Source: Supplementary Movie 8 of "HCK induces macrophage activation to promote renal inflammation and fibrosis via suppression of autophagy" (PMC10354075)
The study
The authors study the role of the kinase HCK in macrophages and in kidney inflammation and fibrosis, using knockout mice, cultured macrophages and HCK inhibitors.

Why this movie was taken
It is one of 12 movies of bone marrow-derived mouse macrophages (BMDMs) in a 3D random-migration assay: wild type (1-4), HCK knockout (5-8) and dasatinib-treated (9-12). This one is HCK knockout. Cells were suspended in Matrigel in a glass-bottom chamber at 37 °C and 5% CO2 and imaged every 3 min for 10 h. Z stacks (30 µm steps, 1500-2000 µm above the glass) were projected, made 8-bit, thresholded and tracked with ImageJ TrackMate. The methods say the first 15 images were removed, which fits the 185 frames here. Single panel; no fluorescent marker is described. Dark marks on white are the thresholded image; each circle marks one detected cell, and coloured lines appear to be tracks (the meaning of individual colours is not given). No clock or scale bar is visible.

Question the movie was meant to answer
How do HCK-knockout macrophages move in a 3D matrix, and how fast, for comparison with the other groups?

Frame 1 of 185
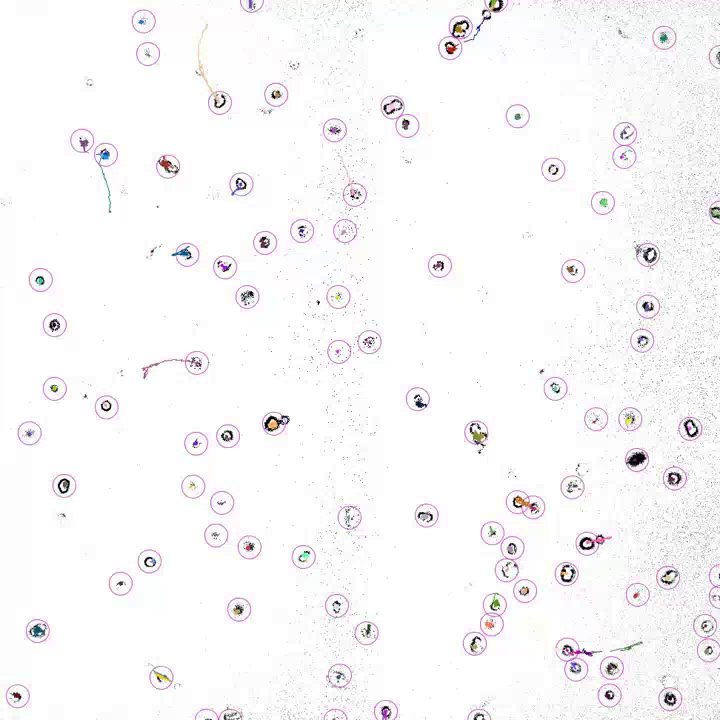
These are bone marrow-derived macrophages lacking HCK, a myeloid Src-family kinase, embedded in Matrigel, a dense laminin- and collagen IV-rich gel. With no imposed chemical gradient, each cell must choose its own direction. In this kind of matrix, macrophages are known to move mainly in a slow mesenchymal mode: actin pushes out protrusions, integrin adhesions and podosomes grip the gel, proteases open a path, and myosin pulls the body forward. In other studies, HCK supports podosome organisation and matrix degradation, and its loss hampers mesenchymal migration in Matrigel. The movie asks how much motility remains without it.

At the start, dozens of macrophages lie scattered, mostly singly, with a few touching or close pairs. Many have compact, rounded outlines, some are oval, and few show an obvious long protrusion, although thresholding would erase thin ones. Faint, broken outlines are probably cells at other depths, so weak signal need not mean a dying cell.

Tracks are already drawn, so they probably show whole trajectories rather than past movement. If so, most cells will stay within about a body width, while a handful travel several cell diameters along fairly directed paths. That would mean motility is uneven, not abolished; how it compares with wild type cannot be judged here.

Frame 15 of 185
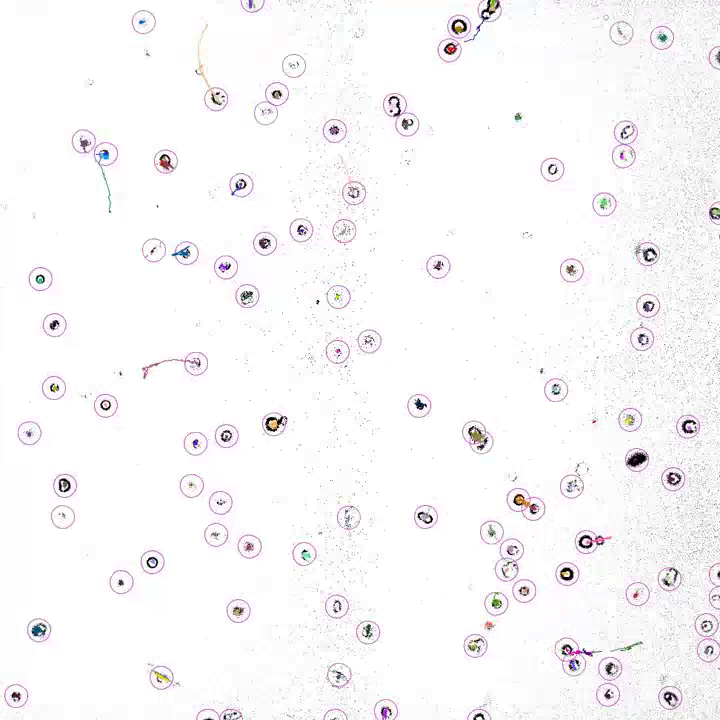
Over these roughly 42 minutes, most HCK-knockout macrophages hold their place in the gel, shifting by only a fraction of a body width. They are not inert, though: one oval cell in the crowded lower group becomes rounder and stays so, while others change outline around a nearly fixed centre. This probably reflects actomyosin reshaping the cortex without enough grip or matrix clearance to carry the body forward, but focus changes could contribute.

The macrophage at the start of one long path near the upper left has edged only slightly along it. Its longer move must come later if the path belongs to this cell. Long trajectories already drawn at the start remain unchanged, supporting the idea that they show whole tracks.

A close pair near the centre is now detected as two cells; without a visible cleavage sequence, this is better read as separation or improved detection than division. Faint cells gain and lose circles, so that is not arrival or death.

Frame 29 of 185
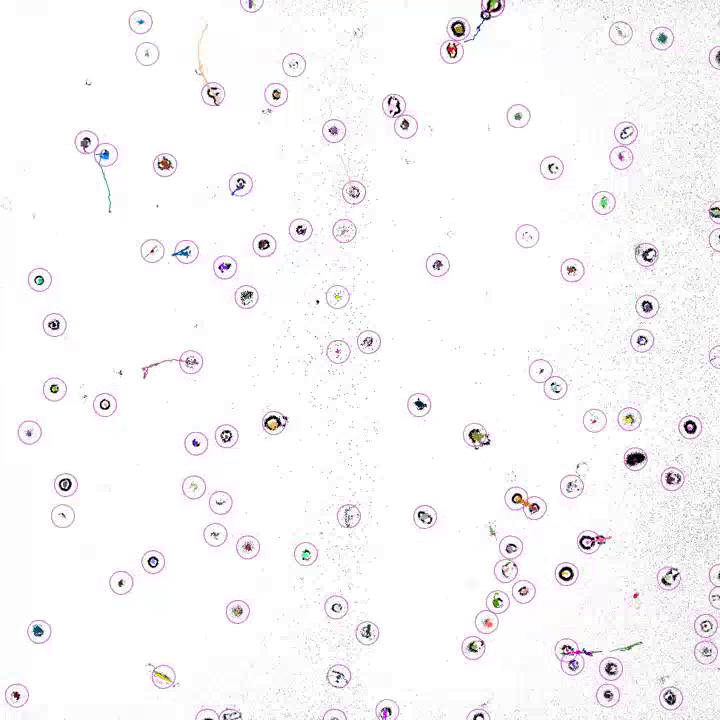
Most HCK-knockout macrophages still hold their positions, but two are now creeping along the long paths drawn for them. The one at the upper left and another left of centre each advance roughly half a body width in about 42 minutes, both toward the far end of their path (a body width here is the diameter of a compact, round cell). This strengthens the idea that these are whole tracks and that the cells have only begun their journeys. Such slow, directional advance fits mesenchymal crawling, in which each protrusion must grip and open the gel before the body follows. If so, some of that machinery works without HCK, though adhesion and proteolysis are not visible here.

Near the right edge, one macrophage's open outline closes into a thick ring within about 12 minutes and stays closed, probably through rounding or a focus shift, with almost no displacement.

The central pair noted earlier is again detected as one object, so the apparent separation was probably a detection change.

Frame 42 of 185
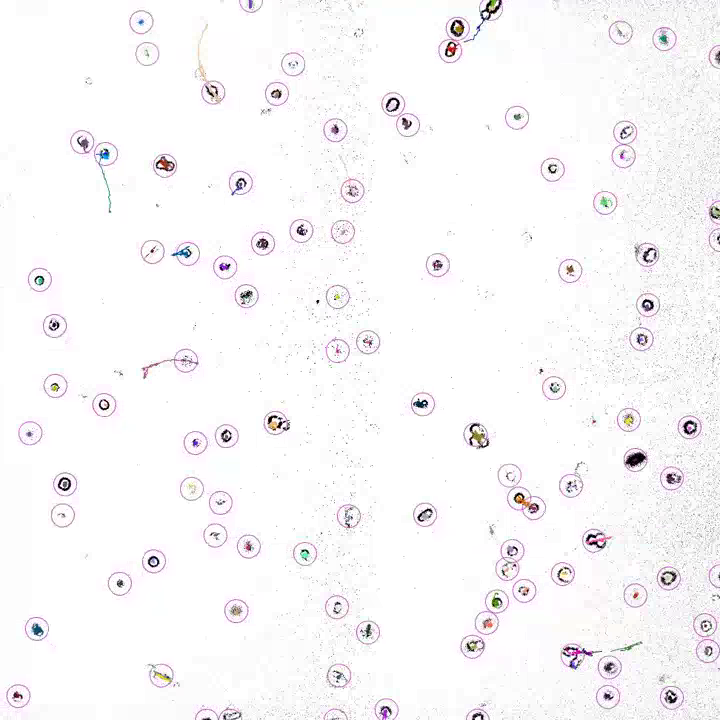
The clearest activity is now in the crowded lower right. One HCK-knockout macrophage there stretches along its drawn path: a small round body that has adjoined its leading side since the start opens out within about 12 minutes, leaving a two-lobed outline whose centre advances by about a third of a body width. This could be a protrusion filling space in the gel, but a second, overlapping cell fits the small closed outline as well.

Lower down, two macrophages that were separate rings until now lean toward each other, touch within the last quarter of an hour and are then detected as one. Cell contact or overlap at different depths, not division, produces this shape.

The mover left of centre creeps on by about a third of a body width, while the upper-left one nearly stalls, so progress is intermittent.

Below the two-lobed cell, a thick-ringed, round macrophage turns thin and broken in outline between two consecutive frames and stays so. Spreading would normally take longer. A jump in focus, or swelling and loss of contrast as a cell dies, are both possible, and no viability marker decides.

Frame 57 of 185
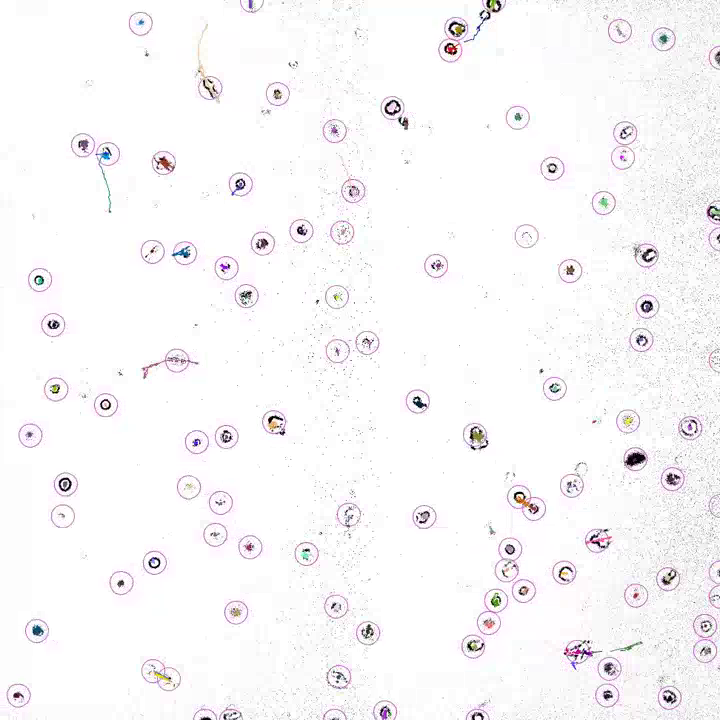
The HCK-knockout movers are pausing and restarting. The upper-left macrophage first slips back a little, then stretches along its path and ends about half a body width ahead, while the one left of centre elongates and gains about two-thirds. Elongation along the direction of travel fits mesenchymal crawling: a front anchors in the gel, then myosin probably draws the rear after it. These cells evidently still polarise without HCK.

The two-lobed macrophage opens into a broader outline along its track but its centre advances only about a third of a body width. No daughters separate, so division is unlikely; whether this is one spreading cell or two overlapping ones stays open. Below it, the two neighbours that met now share one broken, drawn-out outline.

To the right of the two-lobed cell, a ringed macrophage loses its round shape within about 20 minutes and becomes narrow and angular, yet stays put. This may be spreading or polarisation that has not become traction, though focus could contribute. Near the right edge, a compact thick ring becomes a wider, thin outline within about six minutes, the second such loss of contrast; swelling of a dying cell or a focus change could cause it. At lower left, the second circle on an elongated cell is probably split detection, not division.

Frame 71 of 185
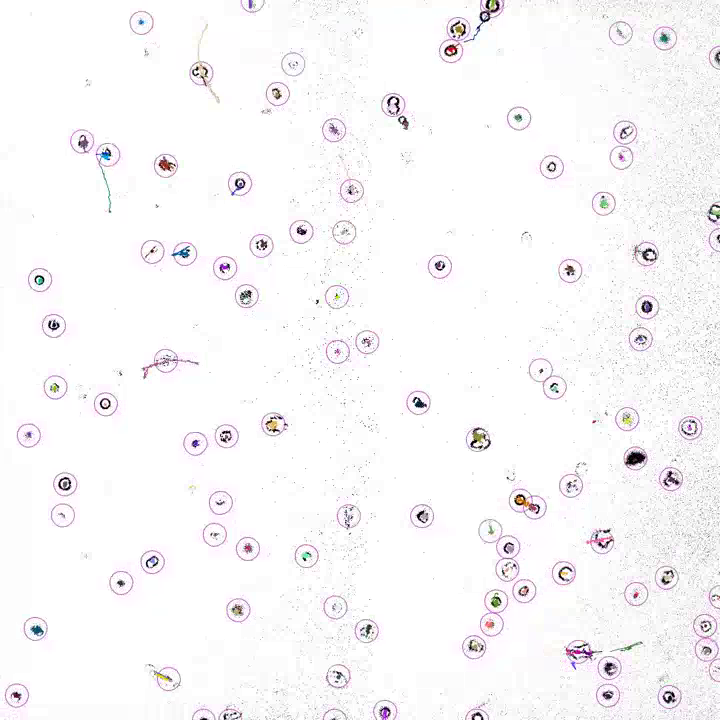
The two leading HCK-knockout movers now advance in the same interval, covering more ground than before. The upper-left macrophage creeps forward fairly steadily, gaining a little over one body width in about 42 minutes, then ends more compact than the stretched shape it began with. Extension followed by shortening fits a mesenchymal cycle in which the front holds and actomyosin pulls the rear in, so at least this cell can complete the cycle without HCK. The mover left of centre gains about four-fifths of a body width, while the formerly two-lobed cell edges on by about a third.

Near the upper centre, a ringed macrophage lengthens into an oval, then within about 15 minutes becomes indented and two-lobed with little net travel. It had a similar waisted shape at the very start and lost it again, so reversible cortical contraction or protrusion is likelier than cytokinesis. The elongated lower-left cell is again detected once, supporting split detection. Most other cells stay put.

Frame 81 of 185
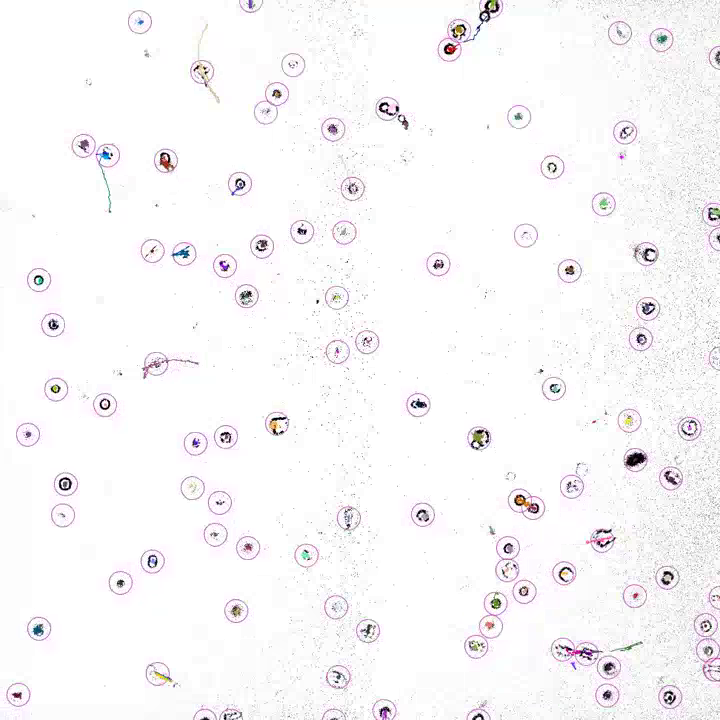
The HCK-knockout movers go back out of step: over about 30 minutes the macrophage left of centre advances roughly four-fifths of a body width, while the upper-left one, having pulled itself compact, almost stops. Pausing after retraction fits a cell that must build new adhesions and open more gel before its next step, though neither process is visible here.

At lower right, the formerly two-lobed macrophage stays in place. Below it, the joint outline formed when two neighbours met stretches markedly, mostly in the second half of the interval, and is again detected as two objects. Two overlapping cells beginning to part is the simplest reading, because two separate cells went into this outline; one cell extending while the other lies out of focus is also possible.

The indented macrophage near the upper centre swings its waist round and becomes one broad, open outline, so early cytokinesis now looks unlikely and reversible cortical reshaping more likely. The lower-left elongated cell's circle shifts while its outline stays put, so this is not migration. Most other cells remain in place.

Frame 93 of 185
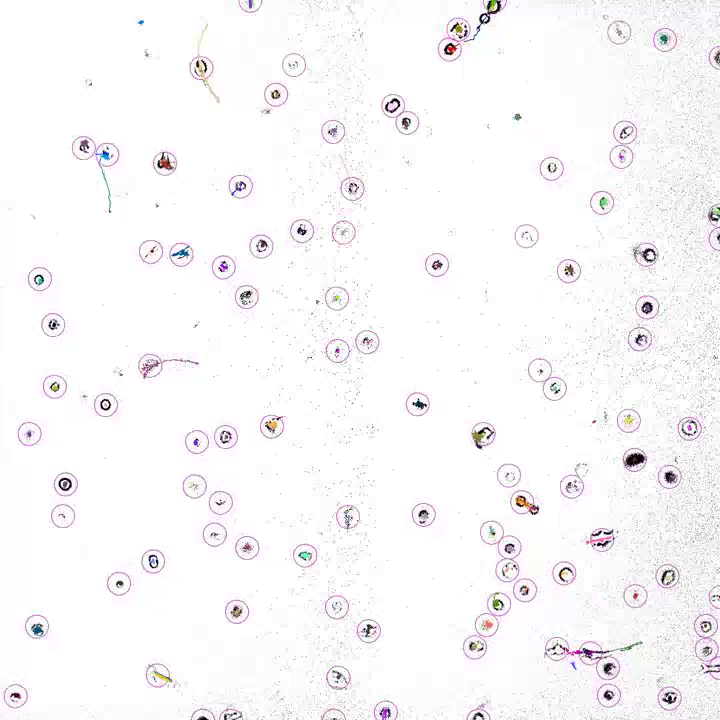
The joint outline at lower right now behaves like two cells. Its detected ends move apart by roughly half a body width over about 36 minutes, each drawn out along the shared line, and little outline remains between them, although thresholding could hide a thin bridge. Two neighbours that overlapped and are now parting fits better than division: two separate cells went into this shape, and no mitotic rounding preceded the split.

The upper-left macrophage creeps on by about a third of a body width, and the mover left of centre gains slightly more, so both continue the step-and-pause crawl without HCK. Left of the midline, another macrophage shifts about half a body width and becomes more compact, leaving a short tail behind, probably rear retraction.

A ringed macrophage right of centre becomes angular and opens toward one side, suggesting protrusion with only slight travel. The reshaped upper-centre macrophage regains a smooth oval outline, supporting reversible remodelling. Most cells remain in place.

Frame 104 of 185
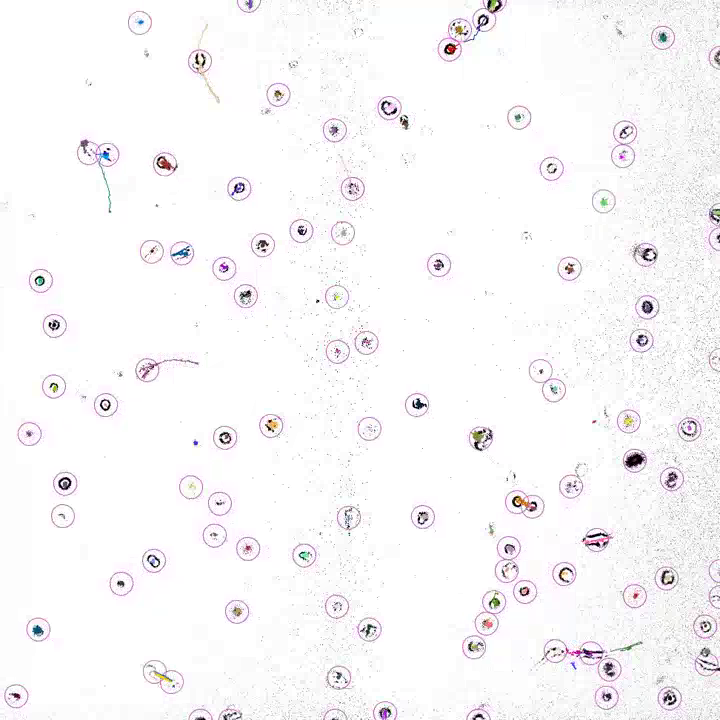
The HCK-knockout movers keep stepping, though not together. Over about 33 minutes the upper-left macrophage gains roughly half a body width, and the one left of centre slightly less. That second cell is already close to the far end of its drawn path, so if the track is whole, its run is nearly over with almost half the movie left. Directional travel without HCK may therefore come in limited bouts, perhaps ending when adhesions fail to renew or the gel ahead stays closed. At far left, a macrophage quiet until now loses its compact outline and edges about half a body width toward its neighbour, perhaps starting to crawl.

At lower right, the parting pair stops separating and both cells lie drawn out along their shared line. Above them, the formerly two-lobed macrophage, now a spindle, slips about a third of a body width back toward its starting point: it is stretched along its track, but its front is not holding.

Near the right side, another macrophage opens toward one side, then becomes compact again within about half an hour, with little net displacement. This suggests an unproductive protrusion, though focus could contribute. Most cells stay put.

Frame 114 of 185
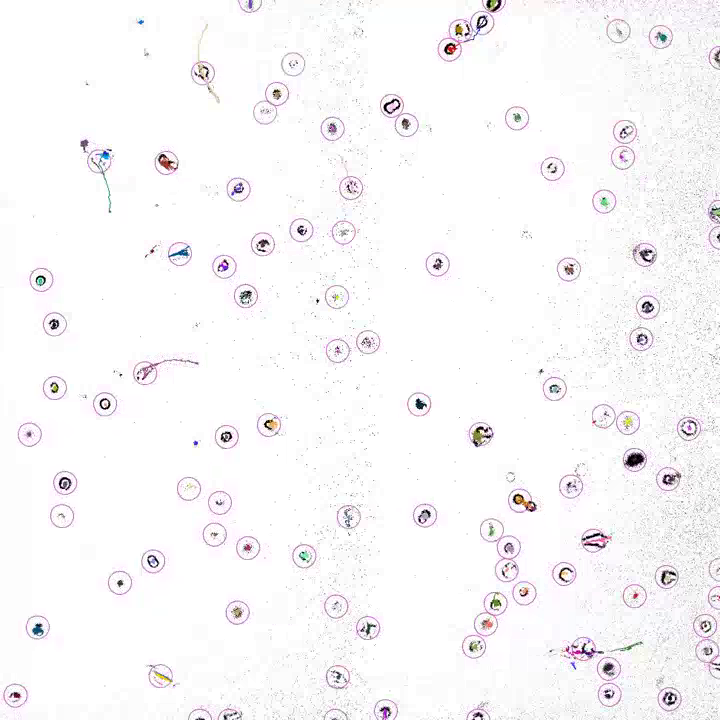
The upper-left HCK-knockout macrophage reverses. After holding its most advanced point for a few minutes it slides back along its own path by about one body width, most of it in the last ten minutes. Loss of front grip would let actomyosin recoil pull it back, or the cell may have repolarised into the space it had already opened. The one left of centre slows to about a third of a body width with a forked outline, as expected near its path's end.

At far left, the macrophage that began to stir sets off: it flattens into a thin strand, slips past the near side of a neighbour that stays put, and gains about a body width along its long path. A cell can evidently switch from holding to crawling hours into the assay without HCK.

The long joint shape at lower right shortens abruptly. Its ends stay apart for most of the half hour, then within about six minutes the trailing part moves toward the other and only one object is detected. The two overlapping cells probably come together again; recoil after rear release would look similar.

Near the upper centre, the ringed macrophage lengthens and becomes waisted again without travelling, another cycle of reversible reshaping.

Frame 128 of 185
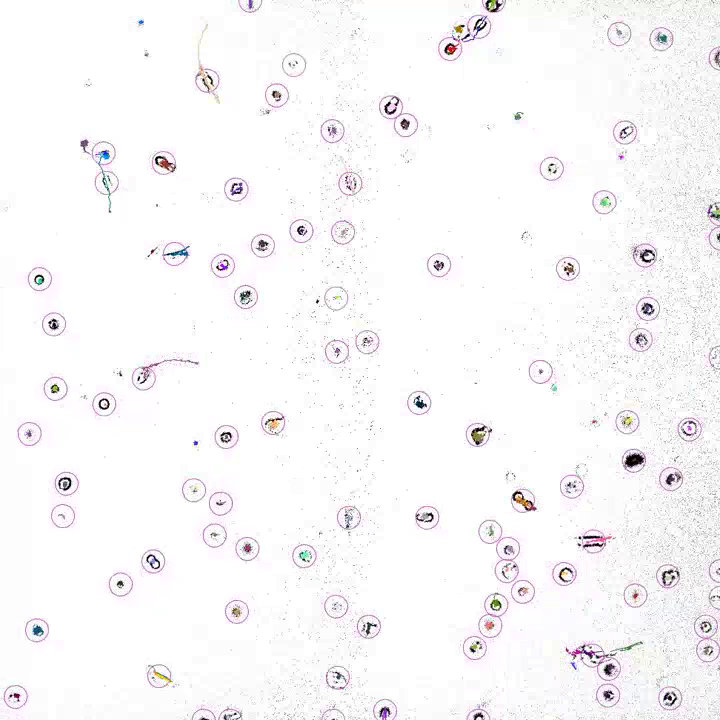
The upper-left HCK-knockout macrophage completes its retreat and turns round. It slides back almost two further body widths, nearly to where its run began, then within about 20 minutes heads out again along the same path, regaining more than one. Reusing one line in both directions suggests that it moves in a channel it has already opened, where grip rather than gel clearance sets direction, but the matrix is not visible.

The far-left macrophage, now clear of its neighbour, crawls steadily down its long path by almost two body widths. The one left of centre barely creeps near its path's end.

Below the centre, one macrophage turns its long axis from upright through diagonal to nearly crosswise without travelling, suggesting unstable polarity without traction. In the lower right group, two touching macrophages draw into one waisted outline, probably by closer contact or overlap. The spindle stays stretched in place, and the upper-centre cell remains waisted without separating, again favouring reshaping over division. At lower left, an oval cell becomes two-lobed; early cytokinesis or reshaping could explain it.

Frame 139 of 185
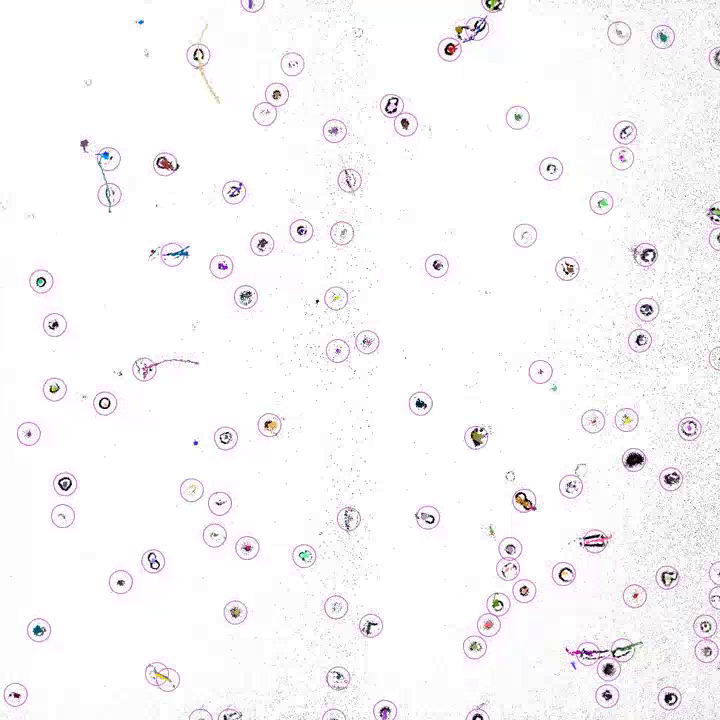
The upper-left HCK-knockout macrophage makes its fastest advance so far, about two body widths in roughly 33 minutes, and ends as a compact ring. Most of this covers ground it had crossed before its retreat; only the last part goes beyond its earlier farthest point. Such speed on used ground fits a pre-opened channel, and rounding at the end fits rear retraction after a successful step. The far-left mover slows to about four-fifths of a body width while keeping its narrow outline along the path. The cell left of centre now backs up by about half a body width from its path's end, and its forked outline becomes more compact, so its run has ended without new grip ahead.

At lower right, the collapsed joint outline stretches again, chiefly in the last dozen minutes, this time the other way, and is once more detected as two objects. Two overlapping cells sliding along each other fit best, though one cell repeatedly extending remains possible.

The two-lobed lower-left cell remains joined after half an hour, making a normal cytokinesis less likely than a persistent constriction or two touching cells. The lower-right spindle stays stretched in place, and most other macrophages do not travel.

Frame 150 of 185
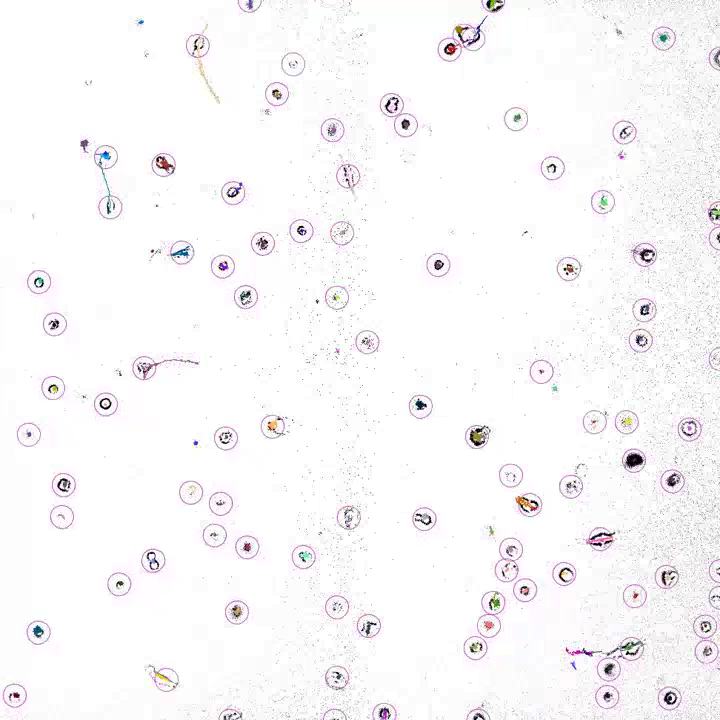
Several HCK-knockout macrophages shorten or pull in this half hour, so contraction seems to work without HCK. The lower-right spindle, long stretched in place, loses its thin rear extension in the first half of the interval, becomes lens-shaped and shifts forward about half a body width. Delayed release of rear adhesions, followed by actomyosin recoil, would explain this. A macrophage left of the midline does the opposite: having slowly drawn out in one direction, it condenses back the way it came by about half a body width, as if its front had let go.

Near the top centre, a macrophage that has been creeping away from its neighbour at the edge bends into a broad crescent and advances toward the next cell, overlapping a faint, wide one on its way.

The upper-left mover stretches from a ring into an oval and gains about half a body width, starting another extension phase. The far-left mover gains about four-fifths and nears its path's end.

The long lower-right shape is again detected only at its forward part, with a thin strand trailing, so one rear is being drawn in or one of the two cells has thinned out of view. The two-lobed lower-left cell still has not separated, further weakening division.

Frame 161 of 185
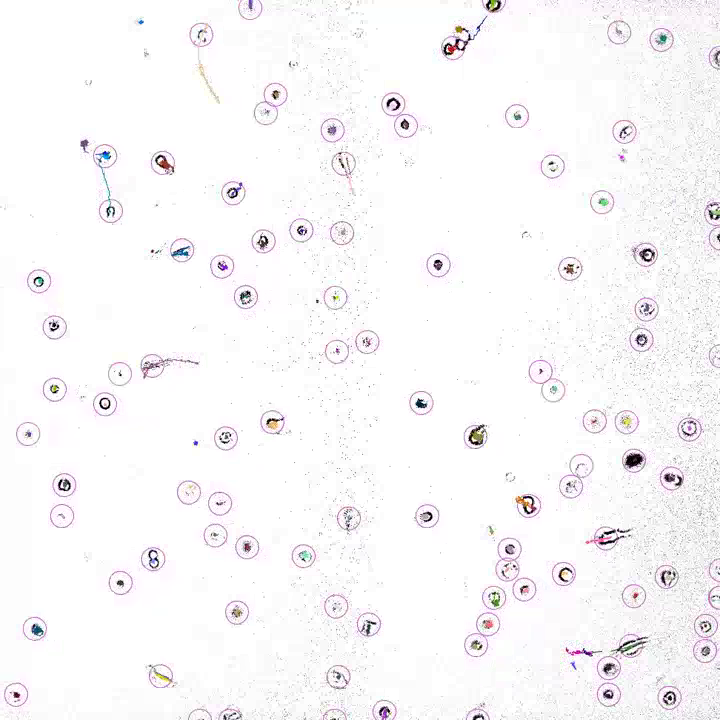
Both halves of the crawling cycle, extension and rear retraction, continue without HCK in this half hour. The largest advance belongs to a macrophage nearer the midline in the upper half: long and narrow, it moves a full body width along its axis, so polarity and traction now agree. The lower-right spindle draws in its rear while its front lengthens, advancing about half a body width; front grip now seems to outlast rear grip. Below it, the long shape withdraws its rear strand and extends forward, but several parallel outlines lie side by side there, so two cells may be drawn out along each other.

The upper-left mover gains about four-fifths of a body width, whereas the far-left one slows to about half. The cell left of centre backs up a further two-thirds along its own path. This could be loss of front adhesion, or reuse of the space it had already opened.

Right of the midline, a waisted macrophage pulls in its side lobe within about 15 minutes and stays compact: contraction without real travel. Near the top centre, the crescent-shaped cell covers about a body width, rounds up and settles against its new neighbour. The two-lobed lower-left cell remains joined, and most others hold position.

